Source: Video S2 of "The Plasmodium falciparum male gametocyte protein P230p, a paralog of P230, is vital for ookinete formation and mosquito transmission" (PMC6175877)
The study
The authors disrupted the p230p gene in P. falciparum NF54 with CRISPR/Cas9 and compared the sexual stages of the mutants with those of the unmodified wild type, in culture and in mosquitoes.

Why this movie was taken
Videos S1-S6 record live male gametocytes after activation in fetal calf serum, which starts exflagellation (release of male gametes). The culture also contains human red blood cells. The file is labelled only "Video S2"; the parasite line is not stated. It is most likely wild type, but this is not certain. It is a single-panel light microscopy view without fluorescent markers, of a live preparation in a Bürker counting chamber. Such preparations were examined about 10-20 min after activation (elsewhere the text says 15-30 min). Frame interval and exact start time are not given, and there is no scale bar or clock in the frames.

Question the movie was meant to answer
After activation, how do exflagellating male parasites behave, and do they interact with the surrounding red blood cells?

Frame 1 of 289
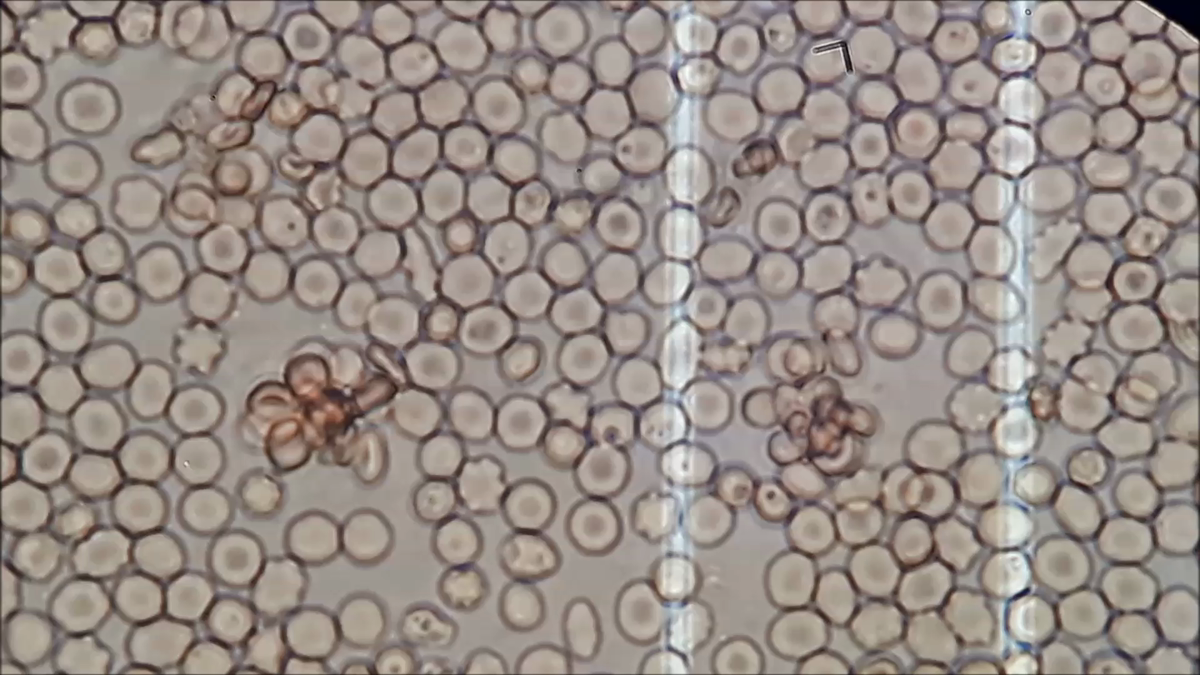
The system is a male *Plasmodium falciparum* gametocyte preparation surrounded by human red cells, most of them apparently uninfected. In the mosquito gut, cooling and xanthurenic acid activate the male gametocyte; here activation was done in fetal calf serum. Other work shows that within about 10-20 minutes the male replicates its genome three times, assembles eight axonemes in its cytoplasm, escapes its host red cell and releases up to eight flagellated gametes. The beating gametes commonly stick to nearby red cells, forming "exflagellation centres". This adhesion depends on parasite surface proteins, including P230, the paralogue of P230p. The experiment asks whether such binding occurs in the line filmed here, probably wild type.

Red cells have already gathered into two compact clusters, overlapping and tilted like petals around a dark core, while most others lie flat in a loose monolayer, some crenated. A looser group contains several cells turned on edge. The cell-poor spaces beside the compact clusters would fit neighbours having been drawn in, though uneven settling could also leave them. Each cluster probably surrounds an exflagellating male, but no flagellum is resolved, and a still cannot distinguish active tethering from passive clumping. Beating-driven tugging of the attached cells would be the deciding evidence.

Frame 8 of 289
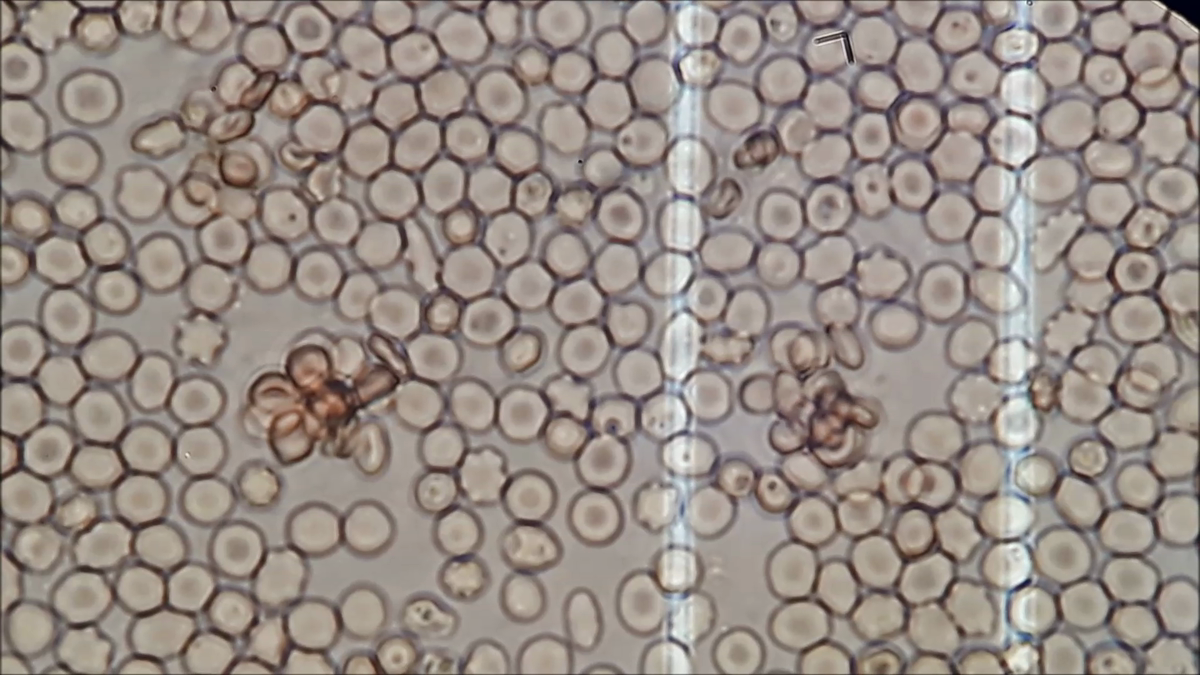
The smaller compact cluster is being worked from inside, which favours an actively exflagellating male there rather than a passive clump. Its red cells shift against one another, and one beside the dark core alternates within a few frames between a broad, pale view and a narrow, finger-like one. The larger cluster is much quieter: its petal-like cells hardly move, the lowest sharpens slightly, and most of the change is in the small cells crowded beneath its core. The flat monolayer nearby, including the crenated cell beside the larger cluster, only drifts as a sheet, so flow alone does not easily explain these local changes.

The likely force is axonemal: dynein-driven bending of gametes still joined to the residual body would pull on red cells stuck to them and deform their soft membranes. No flagellum is resolved, so this remains an inference.

The looser group of edge-on cells is also alive with movement. A small, pale, almost colourless body beside its outermost cell changes from frame to frame, and the overlapping cells beneath it shift. It may hold a third beating male, although the body cannot be identified with certainty. No red cell clearly joins or leaves either compact cluster.

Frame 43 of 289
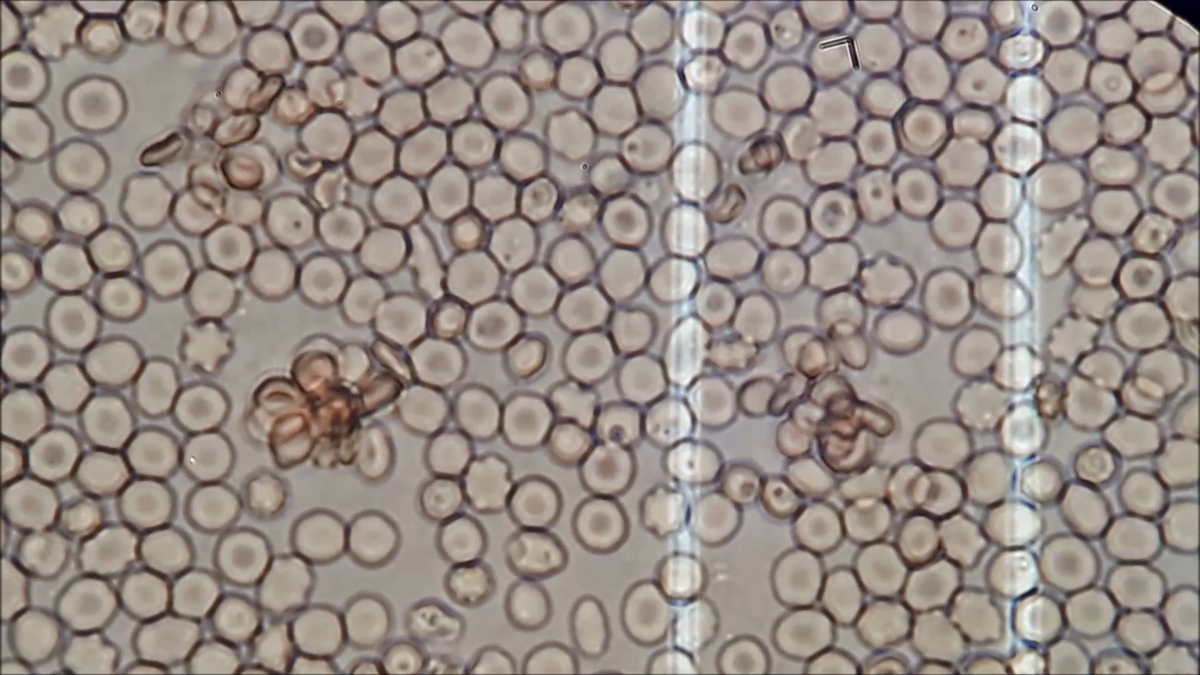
The male presumed to lie inside the smaller compact cluster keeps working its attached red cells. Their overlaps around the dark core change repeatedly, and most strongly near the end, when one cell stays tilted outward like a finger toward the empty space. On the opposite side, a cell between the core and an outlying oval cell turns on edge midway. The petal cells of the larger cluster shift less and largely keep their arrangement, while the small cells beneath its core rearrange. Uneven activity would fit gametes beating in different directions or pulling on differently anchored cells, probably through axonemal bending, though no flagellum or free gamete is resolved.

No red cell clearly joins or leaves either cluster, so the contacts continue to hold under the pulling.

The looser group also moves. Its outermost red cell turns from a pale, oblique view to a dark, edge-on one about midway through the interval and stays that way, and a cell beneath it tips upright. The pale body next to the outermost cell keeps flickering, so traction from a beating male is at least as likely as passive tumbling. The flat monolayer shifts together with the chamber's ruled lines, so its apparent drift is mostly movement of the view and not fluid flow.

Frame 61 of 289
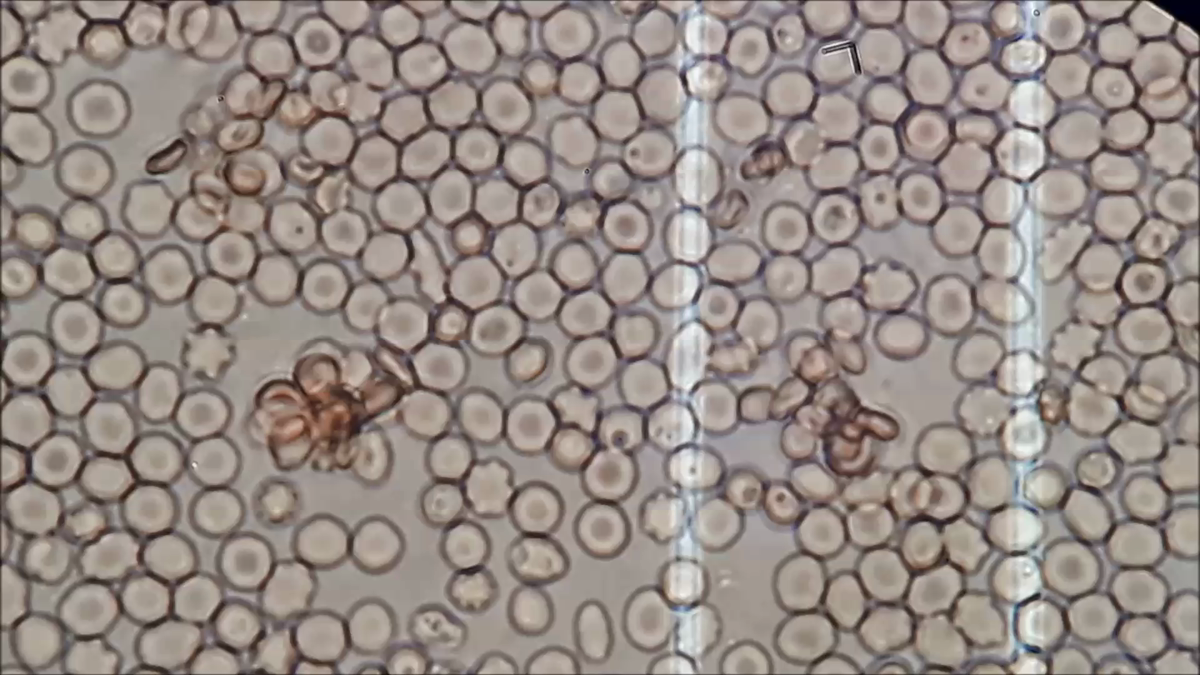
The two presumed exflagellation centres hold their red cells through this interval, with little net rearrangement. In the smaller one, the finger-like cell keeps pointing into the cell-poor space while its neighbours shift modestly around its base. On the opposite side, the edge-on cell between the core and the outlying cell opens again to a pale oval, and the outlying cell presses flat against its free neighbour. The larger one keeps its petal arrangement. A slight focus change alters the shading of the cells, so only the changes in overlap count as possible traction.

A finger that persists through small shifts suggests a cell held tilted or stretched by firm attachment, probably to gametes or the residual body, rather than one flicked out by a single beat. Red cells sticking to one another could also hold it there, and no flagellum is resolved.

No red cell clearly joins or leaves either cluster. In the looser group the outermost cell stays edge-on but jolts repeatedly, and the pale body beside it keeps changing from frame to frame, so this group is still being moved from within, probably by a beating male.

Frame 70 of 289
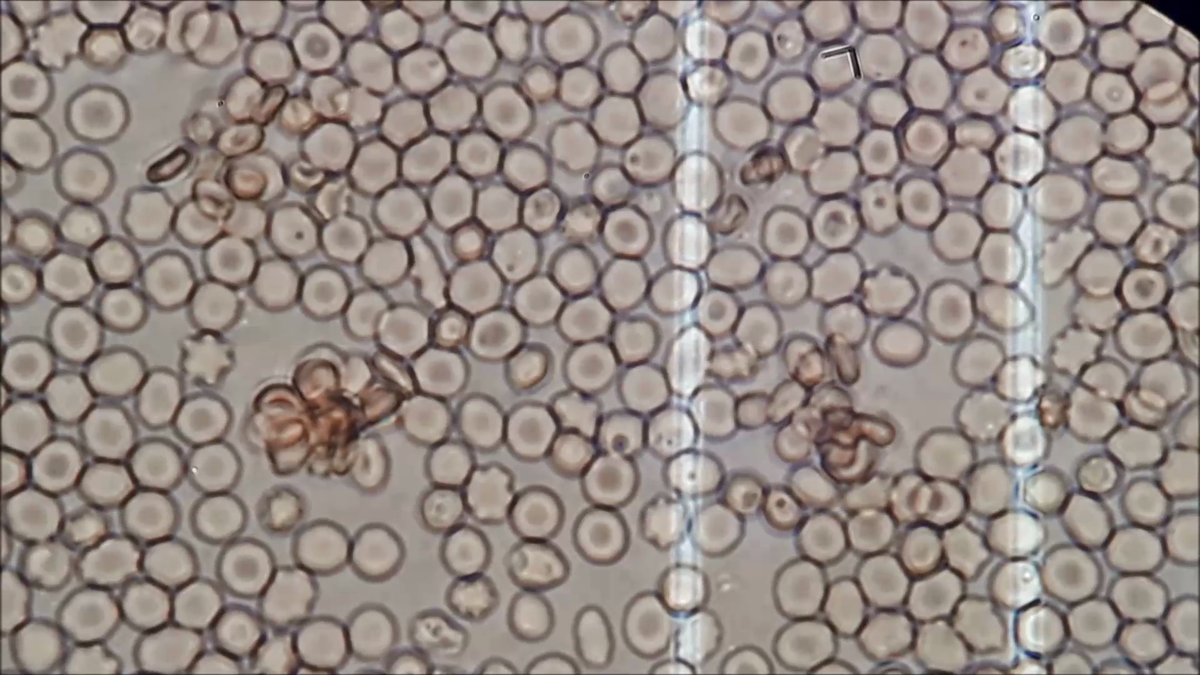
The smaller presumed exflagellation centre is still reworking its red cells, and the movement now reaches its edge. An outlying red cell beyond the core, bordering the cell-poor space next to the overlapping pair, turns from an oblique oval to a narrower, darker, more upright profile, mostly late in the interval, while flat neighbours a cell or two away keep their shape. The finger-like cell stays extended into the cell-poor space, but its base and the curved cell beneath it shift their overlap around the core.

Such local turning fits intermittent pulling by gametes bound to several red cells, probably driven by axonemal bending. A loosely held cell tipping passively could look similar, and a small focus change exaggerates the darker rims. No flagellum is resolved.

The larger cluster keeps its petal arrangement with only slight shifts. In the looser group the pale body and the edge-on cell beside it go on flickering without a large change of layout. No red cell clearly joins or leaves either compact cluster, so the attachments outlast these changes in orientation.

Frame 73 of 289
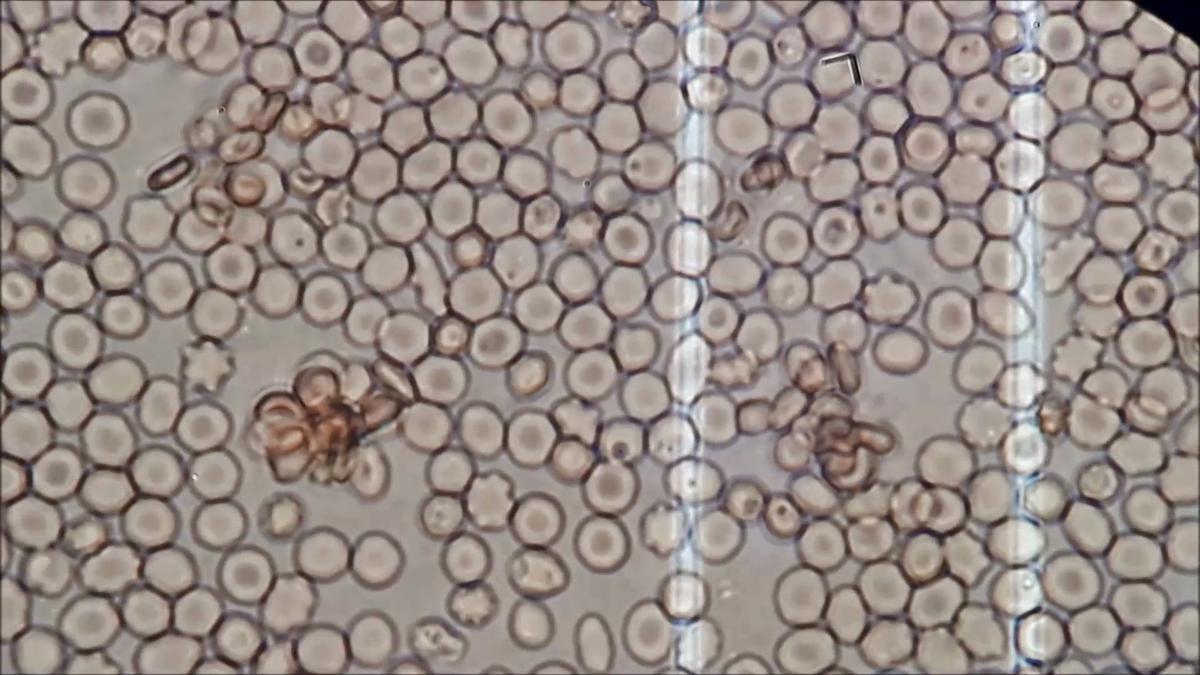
The smaller presumed exflagellation centre is still flexing its red cells, but only slightly over these few frames. The finger-like cell stays anchored and extended, though its outline and its overlap with the curved cell beneath it alter a little. This fits continued weak pulling by gametes attached inside, probably through axonemal bending, but a change this small is weak evidence on its own, and no flagellum is resolved.

The larger centre keeps its petal arrangement, and most of its apparent displacement is shared with the surrounding monolayer and the chamber lines, so it reflects movement of the view and not traction. The crenated cell and the flat cells beside it keep their shapes and spacing, so there is no sign that any force from the cluster reaches unattached neighbours. The looser group keeps its layout, while the pale body within it still flickers.

No red cell clearly joins or leaves either compact cluster, so the existing contacts appear to hold.

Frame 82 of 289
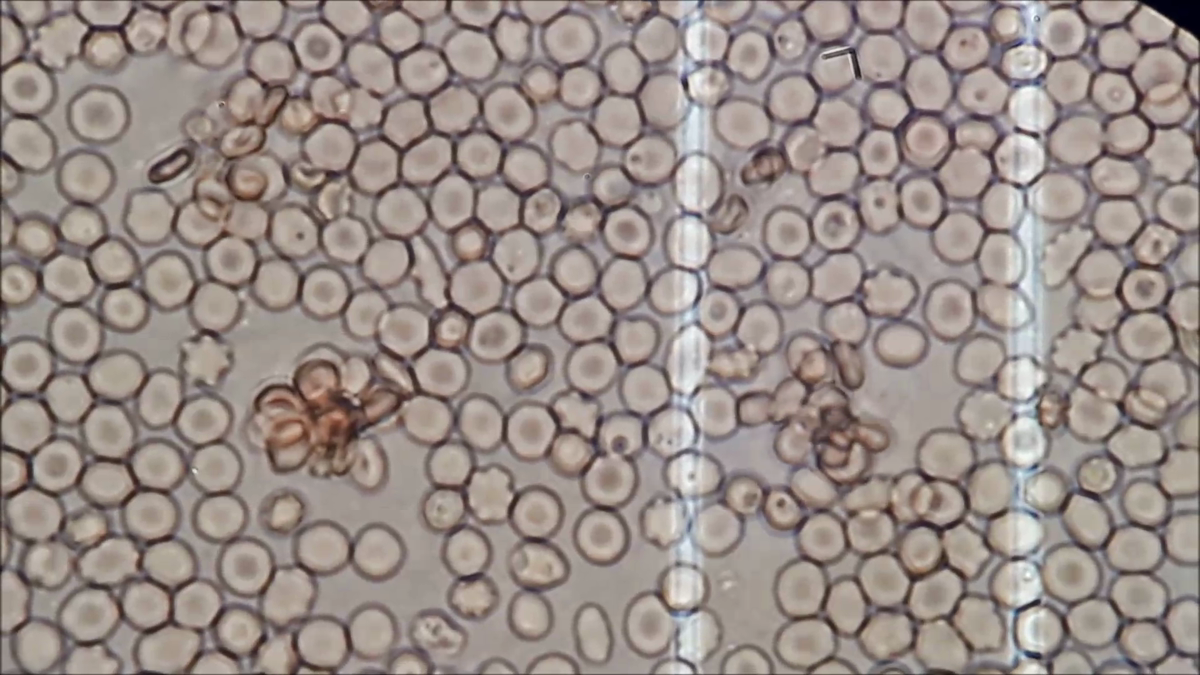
The male presumed to sit in the smaller exflagellation centre is still shifting the red cells around it, although none is displaced far. The finger-like cell stays attached and extended, but its outline fluctuates and ends blunter and paler than before, while the curved cell beneath it overlaps the core differently and the core itself looks darker. Flat red cells across the cell-poor space keep their shapes, so these changes are local to the cluster. The finger cell has probably tilted or moved in height as attached gametes bend their axonemes, rather than being stretched further. Slight defocus may add to the effect, and no flagellum is resolved.

The larger centre keeps its petal arrangement, with only small changes in overlap. The looser group keeps its layout, but its pale body goes on changing from frame to frame, which a settled clump would not do. No red cell clearly joins or leaves either compact cluster. The flat cells bordering the space also come no closer, so this interval shows retention of bound cells, not recruitment.

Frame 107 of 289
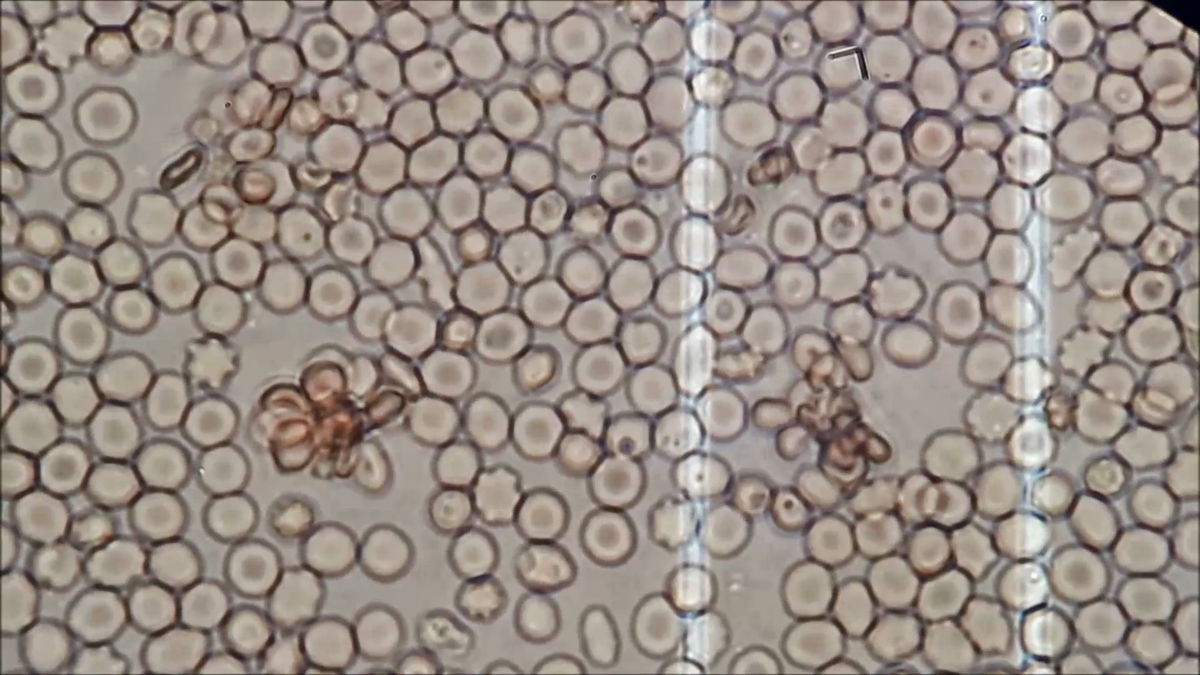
The male presumed to lie inside the smaller exflagellation centre now rearranges its red cells more strongly than in the last few intervals. The finger-like cell swings abruptly at the start, from pointing straight into the cell-poor space to a slanted, darker, sharper profile, and then holds that angle. More slowly, the compact core loosens. The cells between it and the upper pair separate and change overlap, so the dark group stands more apart from its partners.

On the opposite side, an outlying cell that had been pressed into a blunt rectangle against its flat neighbour snaps free about midway through the interval, within a frame or two. It rounds into an oval about a fifth of a cell width closer to the core, and the cells beside the core shift in the same step, while the flat neighbour stays put. So sudden and coordinated a jump is the clearest hint so far of inward traction on a peripheral cell, probably by a gamete bound to it, or to its neighbours, and bending its axoneme. Passive release of a sticky contact remains possible, and no flagellum is resolved.

The larger centre keeps its petal arrangement with only small overlap changes, and no red cell clearly leaves either cluster.

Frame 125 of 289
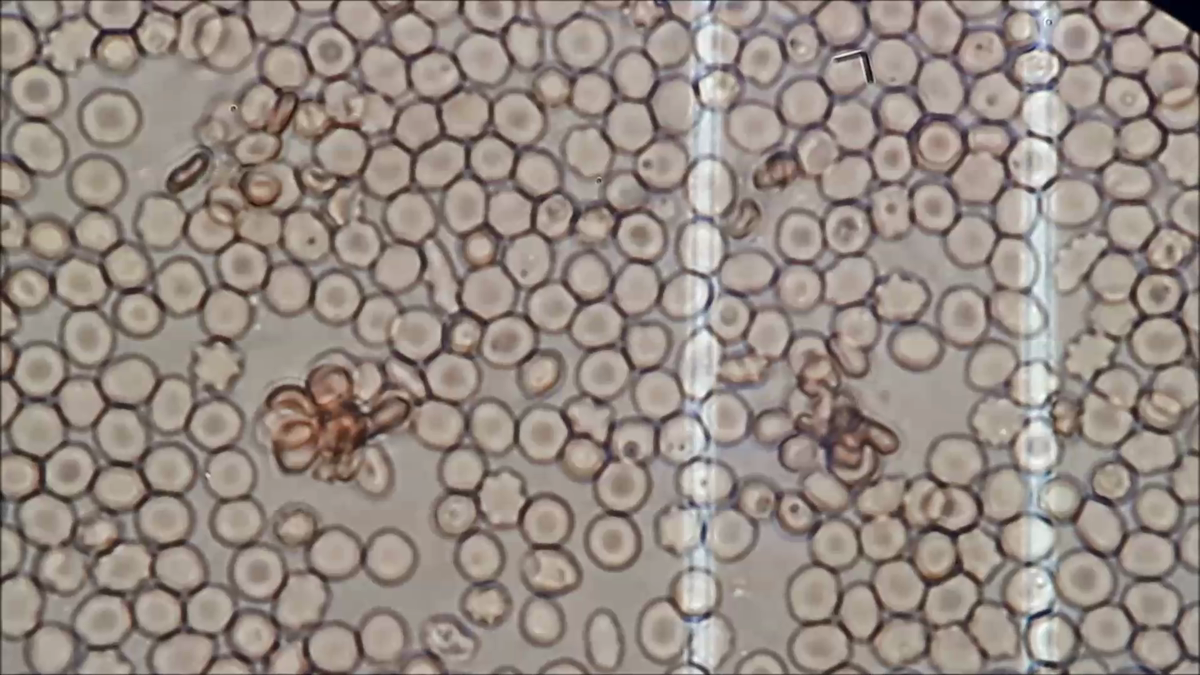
The male presumed to lie in the smaller exflagellation centre moves the finger-like red cell again. Early in the interval the cell changes from a short, dark slanted profile to a longer, paler one with a clear outline, then stays extended with only small fluctuations. A quick change followed by a hold fits a bound cell being tipped into a new stable position, probably by a bending gamete, and not swinging with every beat. Passive rocking could contribute, and no flagellum is resolved.

The narrow cells between the core and the upper pair still form a thin, deformed bridge, and their overlaps keep shifting. The loosening therefore has not become detachment: adhesion, either to gametes or between red cells, still holds the group together. The two oval cells on the opposite side move no closer to the core, so the inward shift noted earlier has not grown into recruitment.

The larger centre keeps its petals, with slight overlap changes, and flat neighbours around both clusters hold their spacing.

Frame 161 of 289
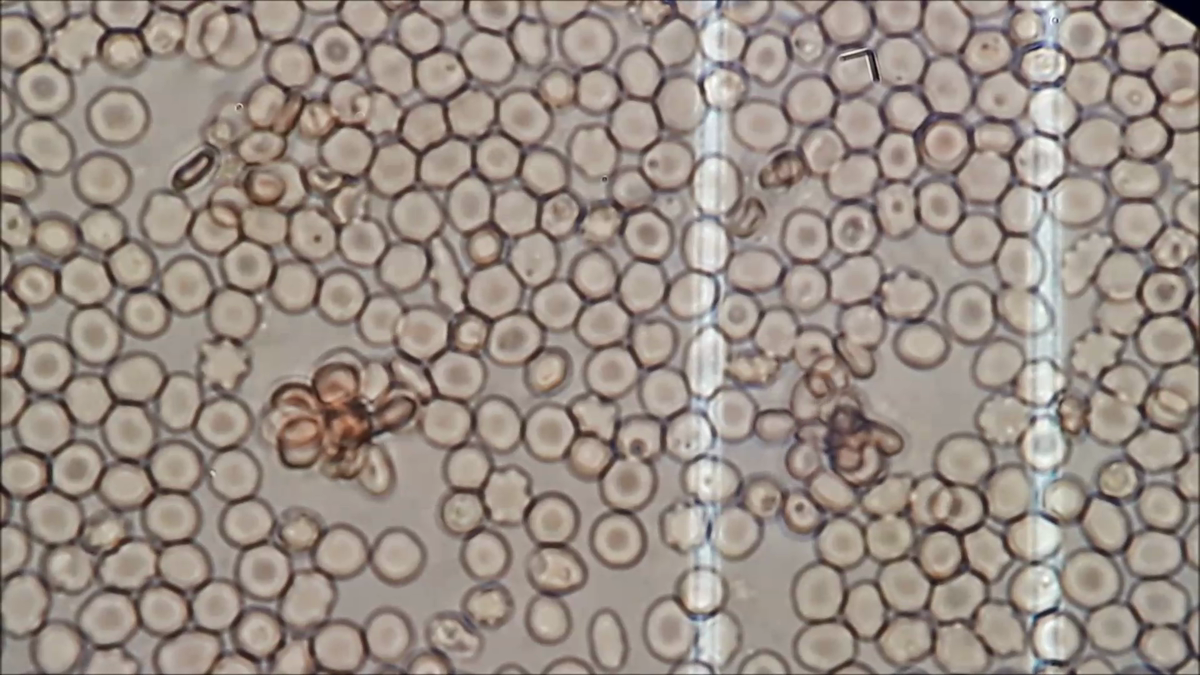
The male presumed to lie in the smaller exflagellation centre shifts its visible work to the side opposite the finger-like cell. Early in the interval a red cell between the core and the outlying oval cell turns into a thin, dark, almost edge-on strip spanning the gap. It holds that pose for a while, then fades and shortens again over the later frames. The oval cell rocks as the strip shortens, but ends about as far from its still, flat neighbour as it began. The strip is therefore probably a red cell tipped on edge or briefly stretched by an attached gamete bending its axoneme, then released. Passive tipping is less likely to reverse this way but is not excluded, and no flagellum is resolved.

The narrow cells bridging the core and the upper pair relax into rounder, overlapping outlines, as elastic red cells do when strain eases or they tilt flat. They remain in contact, and the finger-like cell stays extended.

The larger centre keeps its petals, while the small cells beneath its core go on flickering. No red cell clearly joins or leaves either cluster.

